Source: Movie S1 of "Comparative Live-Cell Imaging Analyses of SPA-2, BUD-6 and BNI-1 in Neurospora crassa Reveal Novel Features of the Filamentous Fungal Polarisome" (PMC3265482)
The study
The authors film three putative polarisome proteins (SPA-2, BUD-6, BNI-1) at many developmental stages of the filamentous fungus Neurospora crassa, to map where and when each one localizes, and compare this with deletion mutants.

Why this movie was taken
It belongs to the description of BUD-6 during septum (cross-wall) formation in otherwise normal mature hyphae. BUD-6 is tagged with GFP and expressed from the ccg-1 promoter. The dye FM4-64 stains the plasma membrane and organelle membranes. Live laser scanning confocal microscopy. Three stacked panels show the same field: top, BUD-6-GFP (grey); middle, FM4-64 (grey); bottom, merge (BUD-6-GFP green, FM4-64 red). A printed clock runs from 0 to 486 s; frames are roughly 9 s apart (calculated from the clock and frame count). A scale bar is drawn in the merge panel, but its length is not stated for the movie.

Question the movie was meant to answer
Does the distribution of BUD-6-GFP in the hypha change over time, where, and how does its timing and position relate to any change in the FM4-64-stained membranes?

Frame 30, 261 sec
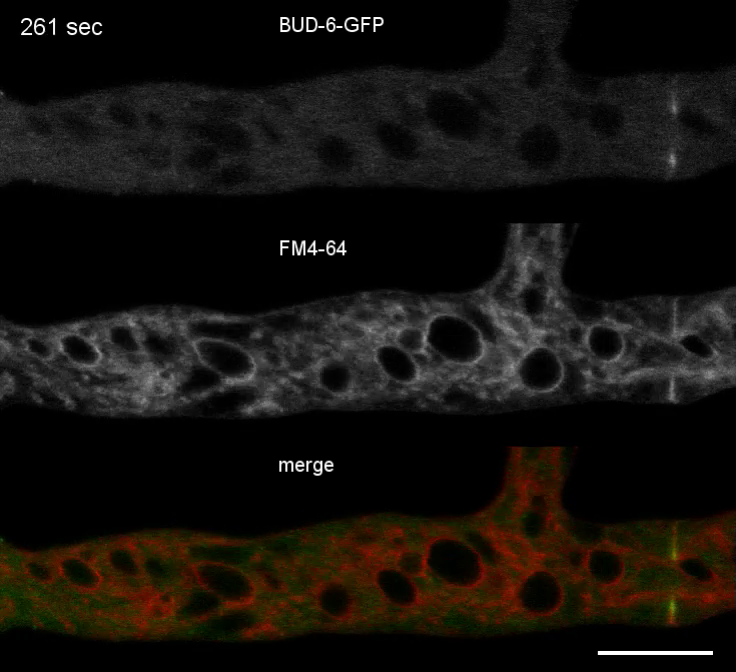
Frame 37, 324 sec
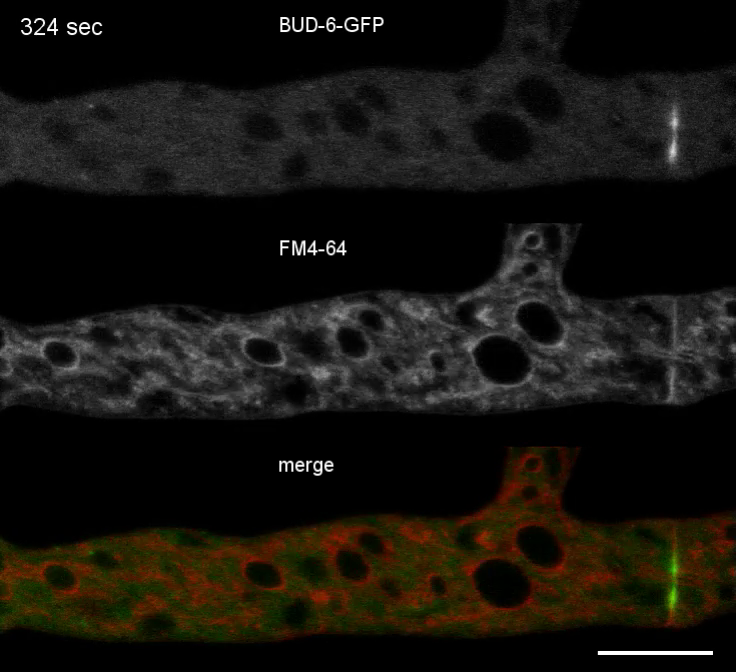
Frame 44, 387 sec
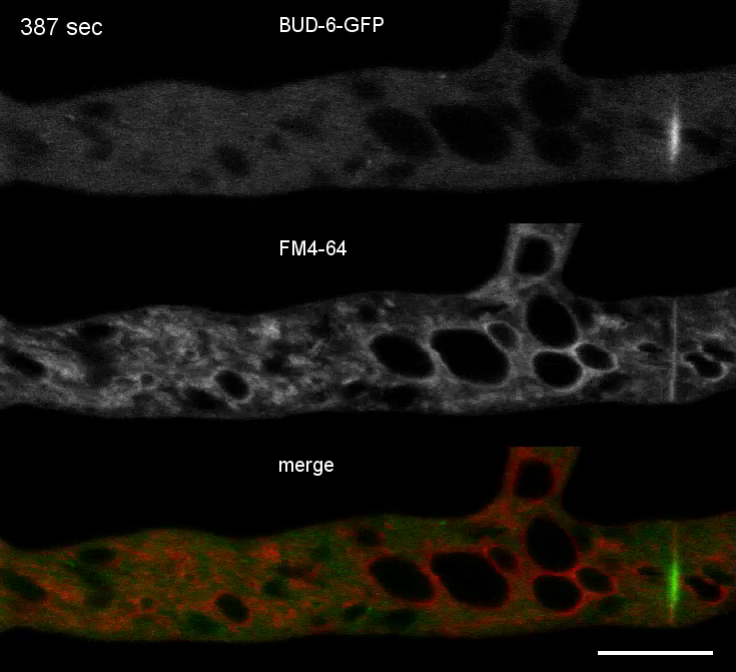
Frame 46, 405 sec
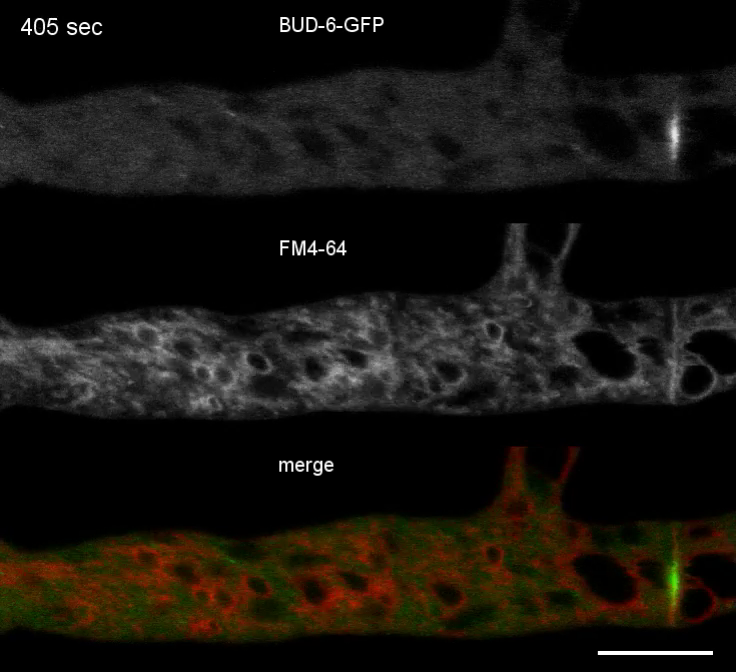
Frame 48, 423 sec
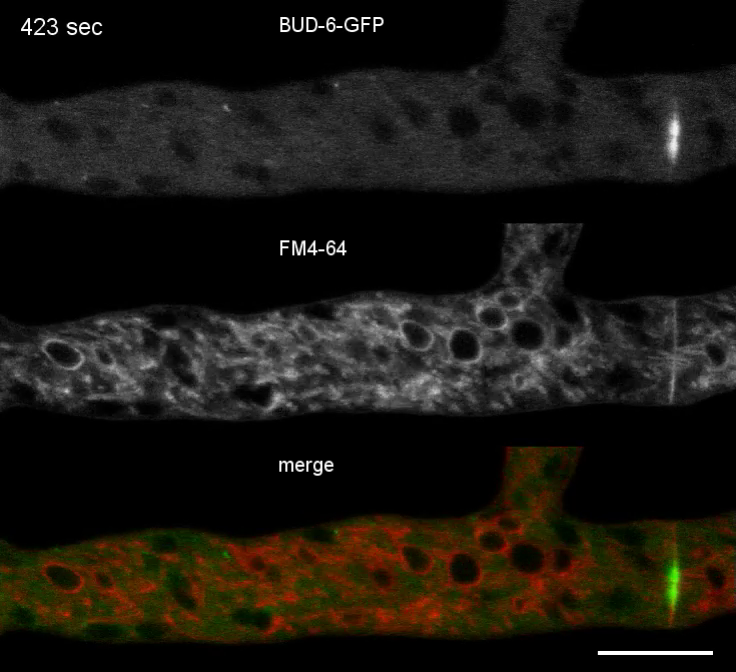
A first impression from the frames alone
The septum may change from letting large vacuoles squeeze through to holding them back. Seen: vacuoles draw to a point at the gap at 243 s and 333 s, with plausible matches just beyond 9 s later; a stretched vacuole spans the opening at 270 s. At 450-477 s vacuoles stay at the septal face for 9-18 s. Inference: the pore becomes a size filter while finer cytoplasm still passes. Out-of-plane movement and mistaken matches remain possible at 9 s sampling.

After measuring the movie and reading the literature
Large vacuoles seem to squeeze through closing septum
As one fungal cross-wall closes, vacuoles wider than the narrowing hole seem to be carried through it by the flowing cytoplasm (three candidate passages late in closure); a later switch to holding big vacuoles back is not shown, because almost none arrive in the final minute.

A Neurospora hypha builds its cross-wall while cytoplasm streams past. The first reader saw large vacuoles drawn through the closing hole and later ones stopped at its face, and proposed that the pore becomes a size filter.

First, what could not be tested. A filter in the last minute needs large vacuoles to arrive then, and none of 32 px or more did in frames 47-54. Vacuoles are unlabelled and seen in one plane of one septum, so each passage is a candidate. Three other movies could not help.

The squeezing half is supported. BUD-6 marks the rim: its gap falls from 60 px at 243 s to 28 at 333 s and 13-15 at 414-441 s, about 1.2-1.3 um. Large vacuoles appeared just downstream in 5 frames, all 5 directly after a frame with a large one upstream; in 25 frames without one upstream, none followed (p=0.002, post hoc, frames not independent). Three of the five are late, from 3 of 4 frames with arrivals: 333-342 s at a 28-23 px gap, then 396-405 and 405-414 s at roughly 15-20 px, with upstream vacuoles of 47-54 px. Shapes agree: one vacuole is drawn to a point at the pore at 333 s, and a stretched body spans the line at 270 s.

Against this, 7 of 12 frames with a large vacuole upstream had none downstream next, and the early subset alone is not significant. Some may have entered the branch, left the small field or lagged. At a looser threshold, 2 late arrivals were not seen downstream.

The holding half is not shown. A vacuole of about 23 px sits near the pore axis for two frames, 450-459 s, and is gone at 468 s; it could be briefly lodged. A smaller one stays off axis in the upper corner at 459-477 s. A dark body already lingered there at 324-342 s while vacuoles passed, and corner persistence does not rise with closure (possibly including septal signal). Meanwhile the supply of large vacuoles falls. Slow corner flow is inferred.

Figure 1F prints two of these moments without discussing vacuoles; its times imply 7.5 s per frame, not 9. Figures 10, 11 and 13 add nothing on septal passage. The nearest paper opened, on Schizophyllum, shows a vacuole crossing a mature septum after cutting. What remains new is candidate passage during closure, a modest addition. Labelled vacuoles with fast 3D imaging would settle it.

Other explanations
1. Size filter arising late (first reader), about 0.12. For: a 23-px vacuole near the axis for two frames against a 13-15 px gap; 2 arrivals of 28-32 px unseen downstream at one setting. Against: two candidate passages of 47-54 px vacuoles at 396-414 s with nearly the same gap; the corner vacuole is off axis. Untested in the final minute because no large vacuoles arrive.
2. Far-side vacuoles came from out of plane or back from beyond the right edge, about 0.15. For: only 60 px visible downstream, 7 of 12 unmatched. Against: 0 of 25 downstream without an upstream large vacuole; mostly rightward trunk displacement, though weakly correlated; jagged edge at the pore exit suggests motion during the scan.
3. Plugging or stopped flow, below 0.03. Trunk displacement of about 66-100 px per frame at 441-477 s (weak, c 0.22-0.31, and the branch is another outlet); membrane pattern keeps changing beyond the pore.
4. Display artefact: f55-57 are duplicates; the window tests stop at f55; no other splice found.

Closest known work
Nearest: PMC2695808 (opened in passages). Schizophyllum commune; Fig 2 shows a vacuole moving through a septum after laser cutting. Same: vacuole carried by flow through a septum. Differs: mature septum of a basidiomycete, flow induced by cutting, no pore-to-vacuole size comparison. Left as new: candidate passage through a septum that is still closing, with vacuoles wider than the ring gap.
PMC2694278 (opened): Neurospora streaming up to 60 um/s, pores kept clear for large organelles; no vacuole sizing.
PMC2690989 (passages): streaming through a Sordaria septal pore (Video S1); no closing septum.
PMC4011870 (passages): Neurospora septation, ingrowth to completion about 5.5 min; organelles including nuclei flow freely through the pore; no vacuole passage during constriction in the passages read.
PMC3265482: vacuoles through fusion pores.
Papers on eddies beside septa and nuclei passing septa are remembered only; searches did not return them.

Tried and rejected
Trunk displacement by cross-correlation: correlations of 0.14-0.48 overlap the lag-6 null, so slowing of flow could not be measured (an earlier version returned nothing). FM4-64 pore edge: the septal line appears continuous late, so the BUD-6 gap was used. Downstream dark fraction: noisy and insensitive. Early-period arrival test alone: not significant (p 0.074-0.25). Linking individual vacuoles: displacement exceeds their spacing. Lower-corner dwell: contrast too weak.

